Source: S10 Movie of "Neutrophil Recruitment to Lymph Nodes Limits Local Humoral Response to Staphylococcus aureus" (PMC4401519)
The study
The authors inject Staphylococcus aureus, killed or live, under the skin of mice next to the inguinal lymph node, image neutrophils and lymphocytes there, and test whether neutrophils affect the antibody response.

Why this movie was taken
It looks at neutrophils and antibody-lineage cells together at a later stage of the response. A BLIMP1-YFP mouse was immunized with killed S. aureus bioparticles; the inguinal node was imaged in the living animal by two-photon microscopy at day 7, 24 h after transfer of bone marrow-derived dsRed neutrophils. Green: BLIMP1-YFP cells (BLIMP-1 rises as B cells become plasma cells). Red: transferred neutrophils. White lines: neutrophil tracks added in Imaris. The caption does not name the broad dull-red tubes or blue fibres; from the paper's other movies they are probably blood vessels (Evans blue) and collagen (second harmonic). Single panel. Z depth 35 µm, one stack every 12 s, played at 20 frames per second; no clock, total duration not stated. Scale bar 50 µm.

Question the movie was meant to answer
How do the transferred neutrophils behave relative to the BLIMP1-YFP cells in the immunized node?

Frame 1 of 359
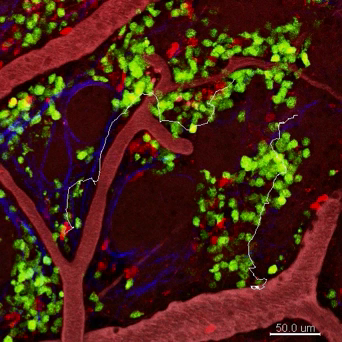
Seven days after immunization, this lymph node holds a dense population of antibody-lineage cells. B cells that met antigen are turning into plasmablasts and plasma cells, and their rising BLIMP-1 drives the YFP reporter. These rounded cells pack into clusters and cords along branching vessels, leaving dark areas between them nearly empty of reporter cells. The arrangement resembles medullary cords, where plasma cells in other nodes settle near vessels and stromal and myeloid cells that supply survival factors. The dark spaces, some rimmed by probable collagen, could be sinuses, fat cells or tissue full of unlabelled lymphocytes.

Neutrophils normally circulate and enter inflamed nodes through blood or lymph. Here, a day after transfer, dsRed-positive cells lie singly and in small groups beside vessels and among the BLIMP1-YFP cells, so many have probably already left the blood; a few overlap vessels and may still be inside. Some red material could instead be macrophages that took up the vessel dye.

The experiment asks whether neutrophils crawl past, linger beside or touch these cells, contacts through which they might support or restrain antibody production. The tracks are already drawn through and alongside the clusters, but one frame cannot show movement, and overlap within a 35 µm depth does not prove contact.

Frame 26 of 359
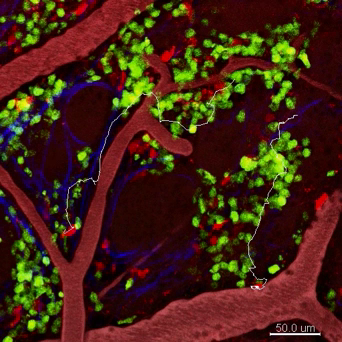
The neutrophils are probing locally, not yet travelling, while most BLIMP1-YFP cells hold their places, as expected of cells settled in a survival niche. This interval is about 3.5 minutes, because every third movie frame repeats the one before it and each new image is probably one 12 s stack. The tracked neutrophil in the vessel fork shifts less than 10 µm. It lingers beside reporter cells, reshapes, then swings its long axis toward a neighbouring BLIMP1-YFP cell by the end. Such turning probably reflects actin-driven protrusions on a polarizing cell. It could be an interaction or simply a change of direction, and contact remains unproven in depth. An exception among the reporter cells is an elongated one beside the large lower vessel, which shifts about a cell length.

A dsRed signal becomes clear at the knotted start of the second track, against that vessel. This neutrophil may have just left the blood, or moved into the imaged depth; no crossing of the wall is visible. Bright cells inside vessels appear and vanish between frames, consistent with neutrophils carried in flow.

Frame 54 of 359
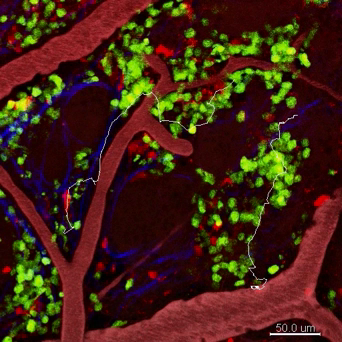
The neutrophil in the vessel fork switches from local probing to directed crawling, while the BLIMP1-YFP cell it had faced stays behind. It first lingers there for about 1.5 minutes, then stretches to two or three cell widths along its track, and finally its rear lets go. It ends about 33 µm away, an average near 9 µm/min over this 3.8-minute interval. This sequence fits amoeboid migration, with actin probably extending the front and myosin contraction freeing the tail. The brief stay argues against a stable pairing. Mid-stretch its signal overlaps reporter signal, consistent with brushing past another BLIMP1-YFP cell, though stacking in depth would look the same.

Behaviour is mixed: neutrophil signals beside the upper branch and the right-hand vessel reshape without leaving. Most reporter cells hold position, and the elongated one by the large lower vessel creeps further along it. The second tracked neutrophil's dsRed shifts from just outside that vessel onto its margin and pales there. It is probably moving above, below or within the wall, and the projection cannot say which.

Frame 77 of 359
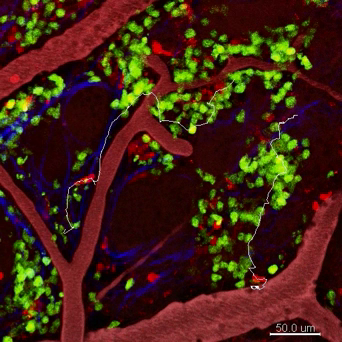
The neutrophil in the vessel fork keeps crawling, but by turning and squeezing past cells in its way. It pauses at first, swings almost a right angle at the bend of its track, then stretches to about 20 µm beside a few BLIMP1-YFP cells, its front reaching close to the vessel's outer side. It covers roughly 30 µm in 3 minutes, near 10 µm/min. The new front was probably steered by gaps between cells and fibres or by a local chemoattractant; the movie cannot separate these. The reporter cells it passes stay put, again favouring brief encounters over stable pairing.

The second tracked neutrophil slides about 10 µm along the margin of the large lower vessel, crosses its edge and becomes bright and irregular outside. This looks like an exit from the vessel. Its dsRed lay outside the same edge earlier, though, so it may only have passed over or under the tube. Nearby, the formerly creeping BLIMP1-YFP cell shortens and slows. By the right-hand vessel, one dsRed body becomes two, probably two neutrophils separating.

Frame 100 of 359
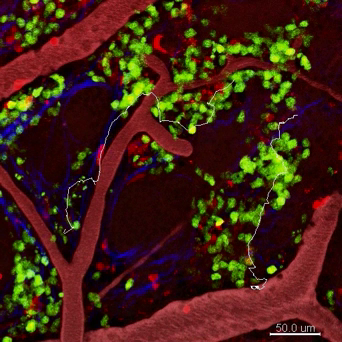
The vessel-fork neutrophil is now using the outside of a vessel as its path. It finishes crossing to the wall, bunches up there for about 1.5 minutes, then turns and stretches along the strip between the vessel and the probable collagen. It then glides more than 20 µm in little over a minute, near 20 µm/min and about twice its earlier average. This stop-and-go fits a cell rebuilding its front before running. The narrow gap probably guides it, though vessel-derived cues or adhesion could too. Few BLIMP1-YFP cells line this stretch, so its fastest run so far occurs away from them.

The second tracked neutrophil also commits to travel, leaving the large vessel's edge and advancing about 20 µm to a BLIMP1-YFP group. Its dsRed then dims and overlaps YFP, so contact or a shift in depth are both possible.

Other neutrophils stay local: the two by the right-hand vessel close up again, and the one by the upper branch curls without leaving. Most reporter cells hold position, but the elongated one by the large lower vessel reshapes, pushes out an arm and turns off the wall.

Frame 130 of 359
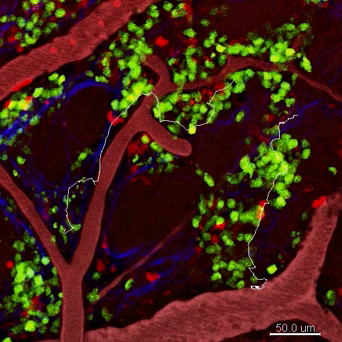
Both tracked neutrophils are now migrating between BLIMP1-YFP groups, changing speed as they go. The vessel-fork cell barely moves at first, then runs along the outer vessel wall at about 15 µm/min for two minutes, still stretched. It slows and thickens near the next BLIMP1-YFP cluster, and by the end spreads into short arms pointing different ways at the cluster's edge. Competing protrusions, probably driven by actin, could be sampling routes where the open strip meets packed cells. A response to signals from the cluster is also possible.

The second cell's dsRed emerges from the YFP overlap, so that encounter was brief, whether contact or depth. It travels about 54 µm in 4 minutes, reaching 20 µm/min in the first half, so the open vessel strip is not needed for such speed. It then slows beside another reporter group where the signals overlap again.

The neutrophil near the upper branch uncurls into a compact body without leaving. At the large upper vessel's edge, dsRed bodies meet and draw out along the wall, then stay, perhaps neutrophils adhering to it. Most reporter cells remain settled.

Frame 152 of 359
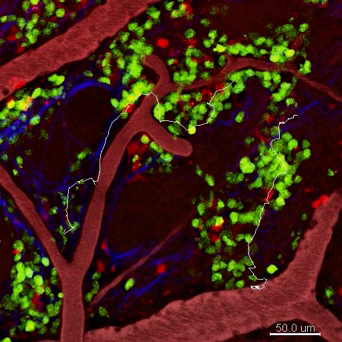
Both tracked neutrophils slow to about 6 µm/min as they meet packed BLIMP1-YFP clusters, well below their earlier runs. The vessel-fork cell first shuffles its short arms in place, then picks one route and slips between cluster and vessel wall, ending thin and drawn out after about 18 µm in 3 minutes. A single narrow leading direction has replaced the competing protrusions, probably because the tight gap forces the cell to deform. The slowing could be physical crowding or signals from the reporter cells; the movie cannot separate them.

The second neutrophil stays beside its reporter group, broadens into the gap at the track's kink, dims, then reappears as a slender body at the next cluster's edge. The dimming could be a dip in depth. Its earlier neighbours stay put, so this encounter lasted minutes.

Elsewhere, the two neutrophils by the right-hand vessel separate briefly and rejoin. Another moves about 12 µm among probable collagen fibres. Dark round shapes in the vessels are probably blood cells excluding the dye.

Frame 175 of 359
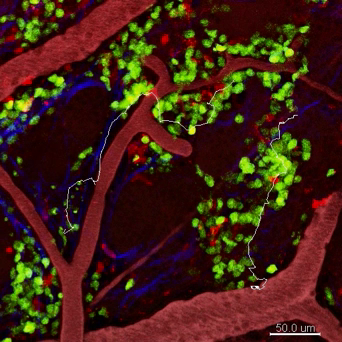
The vessel-fork neutrophil squeezes out of its tight gap and starts across the vessel at its branch point, so packed BLIMP1-YFP cells slow it but do not hold it. It first pushes along the wall, its dsRed overlapping the YFP cluster, then emerges on the far side of that contact zone and ends over the vessel. It covers about 30 µm in 3 minutes, near 10 µm/min. Steady crawling, rather than being swept away, suggests it is passing over or under the tube on its outer surface; crawling inside the wall cannot be excluded in this projection.

The second neutrophil does the opposite: it advances about 15 µm early, then lingers for about 1.5 minutes at its cluster's edge, changing from slender to compact. It may be touching reporter cells, or rebuilding its front before entering the crowd.

The neutrophils by the right-hand vessel again separate and rejoin, while most reporter cells stay put. At the large upper vessel, a dsRed body keeps its hold on the wall. The one among the probable collagen fibres disappears, probably by leaving the imaged depth.

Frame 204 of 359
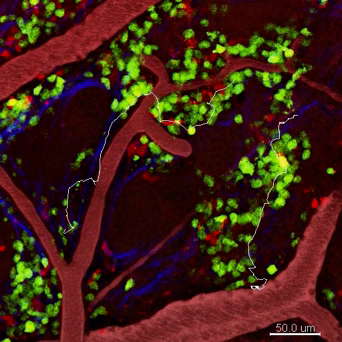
Both tracked neutrophils are now working through BLIMP1-YFP groups, and neither settles there. The vessel-fork neutrophil finishes crossing the branch point and leaves on the other side without being swept off, which favours crawling over the outside of the tube. It then lingers for just over a minute against reporter cells on that wall, its dsRed overlapping their YFP. It works past them, bends through nearly a right angle, and stretches to about 20 µm in the gap beyond. It averages near 10 µm/min along its path. Bending around the corner suggests its new front takes a fresh route before the rear follows, probably where cells are loosely packed.

The second neutrophil ends its pause at the cluster's edge. It flattens, then pushes about 20 µm into the crowd at roughly 6 µm/min. Its signal now merges with YFP, so it is either squeezing between reporter cells or lying above or below them. Those cells largely hold their places. This fits crowding slowing the neutrophil, though contact signals could too.

The right-hand vessel pair separates again but remains local. The neutrophil near the upper branch fades early, probably into another depth. The body adhering to the large upper vessel pales along the margin, and a small dsRed spot appears just outside it by the end.

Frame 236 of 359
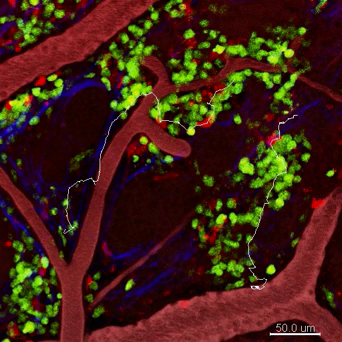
Both tracked neutrophils now alternate slow contact-like phases with quick departures, as if each obstacle must be negotiated before the cell runs. The vessel-fork neutrophil shortens against a bright BLIMP1-YFP cell and pauses for about a minute. It then extends past that cell, with dsRed visible on both sides, and reaches the next cluster's edge at about 20 µm/min, as fast as its earlier run along the vessel. The reporter cell does not move, so the neutrophil probably deforms around it.

The second neutrophil hardly advances inside its crowd for about 2.5 minutes, its dsRed merged with YFP. It then emerges about 15 µm away in just over a minute, beside probable collagen, and spreads at the cluster's edge. Slow inside and fast on exit fits crowding, though release from adhesion would look the same.

A dsRed body becomes clear at the bend the first cell left, probably another neutrophil. One in the sparse tissue below the vessel branch point creeps about 20 µm. At the large upper vessel, the spot outside the wall grows into a full-sized dsRed cell between vessel and reporter cells. This fits a neutrophil leaving the blood, though a cell rising into the imaged depth would look alike. The right-hand pair rejoins.

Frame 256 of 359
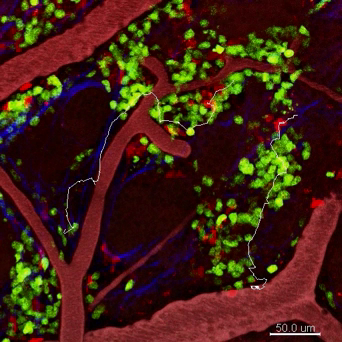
Both tracked neutrophils keep crawling slowly, about 6 to 7 µm/min over roughly 3 minutes, one entering a BLIMP1-YFP cluster as the other leaves one. The vessel-fork neutrophil pulls in from its stretched shape and moves about 10 µm into the cluster's edge. There its dsRed stays merged with YFP for about a minute, then it lengthens and slides on between the reporter cells. They barely shift, so it is probably squeezing past them or passing above or below.

The second neutrophil first spreads over its cluster's edge, then narrows, pushes a front into the sparse tissue and draws its rear free. At the track's next corner its front splits into short arms, as if testing routes. Even outside the crowd it hardly speeds up, so crowding alone does not explain slow movement; rebuilding its front or lingering adhesion may also limit it.

The dsRed body at the earlier bend advances about 14 µm in the first neutrophil's direction, but 6 to 7 µm to the vessel side of its route, overlapping a reporter cell. It probably uses a neighbouring gap rather than the same one.

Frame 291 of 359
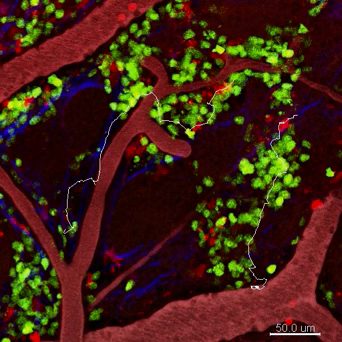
The neutrophils now mostly pause and turn among the reporter cells, while a third one takes roughly the first one's course. The dsRed body from the earlier bend stretches toward the bright BLIMP1-YFP cell, slides around its outer side and rejoins the first cell's track beyond, ending about 25 µm away after 4.6 minutes. Its path strays up to 8 µm, about a cell width, from the first one and meets it again past the bright cell. Loosely packed tissue there probably lets cells through, though a cue left by the first cell is possible. The reporter cell stays put but becomes more angular as the neutrophil leaves, perhaps pressed during passage.

The vessel-fork neutrophil stays at its kink for nearly 3 minutes, then moves up toward the vessel branch, netting about 20 µm. Its dsRed merges with a neighbouring dsRed cell, then stretches along the YFP cluster, so following one identity is uncertain here.

The second neutrophil nearly stops, about 6 µm net, repeatedly changing between arms, elongated and compact shapes in sparse tissue. Stalling away from the crowd again suggests crowding is not the only brake; searching for a direction is likely.

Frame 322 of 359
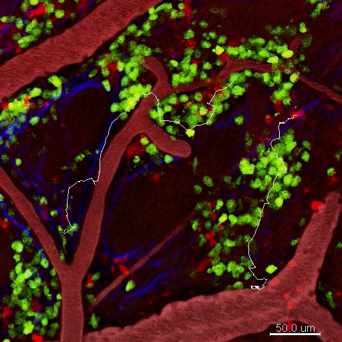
The two tracked neutrophils end differently: one fades among BLIMP1-YFP cells while the other resumes slow crawling away from them. The vessel-fork cell stretches along the cluster under the upper branch, its dsRed merged with YFP, then fades at its track's end within about 2 minutes. It probably slipped deeper or under reporter cells; death or lasting attachment is not shown.

The second neutrophil chooses a direction after its stall. It elongates, shortens and elongates again, netting about 18 µm in 4 minutes, and finishes along a probable collagen fibre. The fibre may guide it, though it could simply lie nearby in projection.

The third neutrophil's signal leaves the first one's course and turns into the cluster, where it dims. The shared course was therefore short, and a lasting trail cue is less likely. The reporter cell it passed looks rounder again, consistent with brief pressing.

Another dsRed body emerges from under the reporter group near the second neutrophil, while most BLIMP1-YFP cells stay settled.

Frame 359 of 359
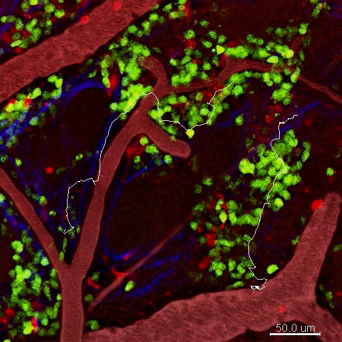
The node ends with neutrophils still reshaping and moving among largely settled BLIMP1-YFP cells. A neutrophil in the space beside the upper vessel branch, a blocky body at the start, stays in place for about half of this 4.8-minute interval. It then draws out to about 20 µm long and pushes into the gap between reporter cells and probable collagen. It advances about 15 µm in 2.4 minutes, near 6 µm/min, another pause followed by a run. Another dsRed body sharpens and rounds in the sparse tissue above the vessel fork, perhaps rising into the imaged depth. Two near the thin vessel extend arms without leaving.

The second tracked neutrophil dims soon after its track ends, leaving a faint rounded trace about 10 µm further on. This fits sinking out of the imaged depth, though its fate is unknown.

Over roughly 48 minutes, neutrophils repeatedly come close to BLIMP1-YFP cells, and the tracked ones pause and move on within minutes. Brief contacts could carry signals, but neither true contact nor any effect on antibody production is shown here.

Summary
Seven days after immunization, BLIMP1-YFP cells form largely stationary clusters and cords beside vessels, resembling medullary cords; most shift only about 1 µm in 5 minutes. Transferred neutrophils move among them by stop-and-go, probably amoeboid, crawling. Every third movie frame is a repeat, so the 241 distinct images, at one 12 s stack each, span about 48 minutes.

The vessel-fork neutrophil probes locally for 5 minutes, then crawls off, leaving the reporter cell it faced. Around 12–16 minutes it runs along a vessel's outside at up to 20 µm/min. It slows to about 6 µm/min at a packed cluster (17–20 minutes), crosses a vessel branch by 26 minutes, threads further reporter cells, and fades at a cluster near 41 minutes.

The second neutrophil emerges at a large vessel's edge and leaves it (8–13 minutes), works slowly through a dense group, emerges by about 31 minutes, stalls in sparse tissue, then crawls away and dims near 44 minutes. Other neutrophils reshape locally, some for the whole movie. At the large upper vessel, a wall-adherent body pales and a cell then brightens just outside, possibly an exit from blood. Crowding, adhesion and searching for direction could all set the stop-and-go rhythm. In another vaccinated node, single neutrophils also switched between slow and fast phases (PMC6881817). Both disappearances probably reflect depth changes.

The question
The movie answers partly. Neutrophils repeatedly come close to BLIMP1-YFP cells, but the two tracked ones pause for minutes and move on, while the reporter cells mostly stay put. Frames 26–54 show the first departure, 130–175 the slowing and escape at a packed cluster, and 175–236 the second neutrophil's passage through a crowd. Some untracked neutrophils remain near reporter cells throughout, so mobility is mixed.

Overlapping signals in a 35 µm depth do not prove contact. Two tracks, with no unimmunized control, cannot show attraction or avoidance. Nothing here measures signalling or antibody production.

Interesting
1. Both neutrophils reach about 20 µm/min only in short bursts after pauses: the first between vessel wall and probable collagen (frames 90–100) and past a bright reporter cell (222–230), the second between reporter groups (102–117). The wall gap is therefore not uniquely fast; repolarization before each run may matter more than place. Confidence is moderate for speed, low for cause. Test by mapping speed against distance to vessels, collagen and reporter cells in 3D, with integrin blockade.

2. A third neutrophil follows roughly the first one's course past a bright reporter cell, within about 8 µm, then turns away (frames 236–322). Confidence in a shared course is moderate; loosely packed tissue seems likelier than a trail cue. Test by comparing many tracks with randomized paths and labelling the extracellular space.

3. Reporter cells in the vessel fork give way to sparse, small YFP specks (frames 1, 77, 175). YFP area there falls by over a third by frame 175, against about a tenth in the whole field. They could be dying or fragmenting, but nearby collagen also changes appearance, so depth drift is likely. Confidence is low. Test with drift-corrected deeper stacks and a death reporter, with and without neutrophils.

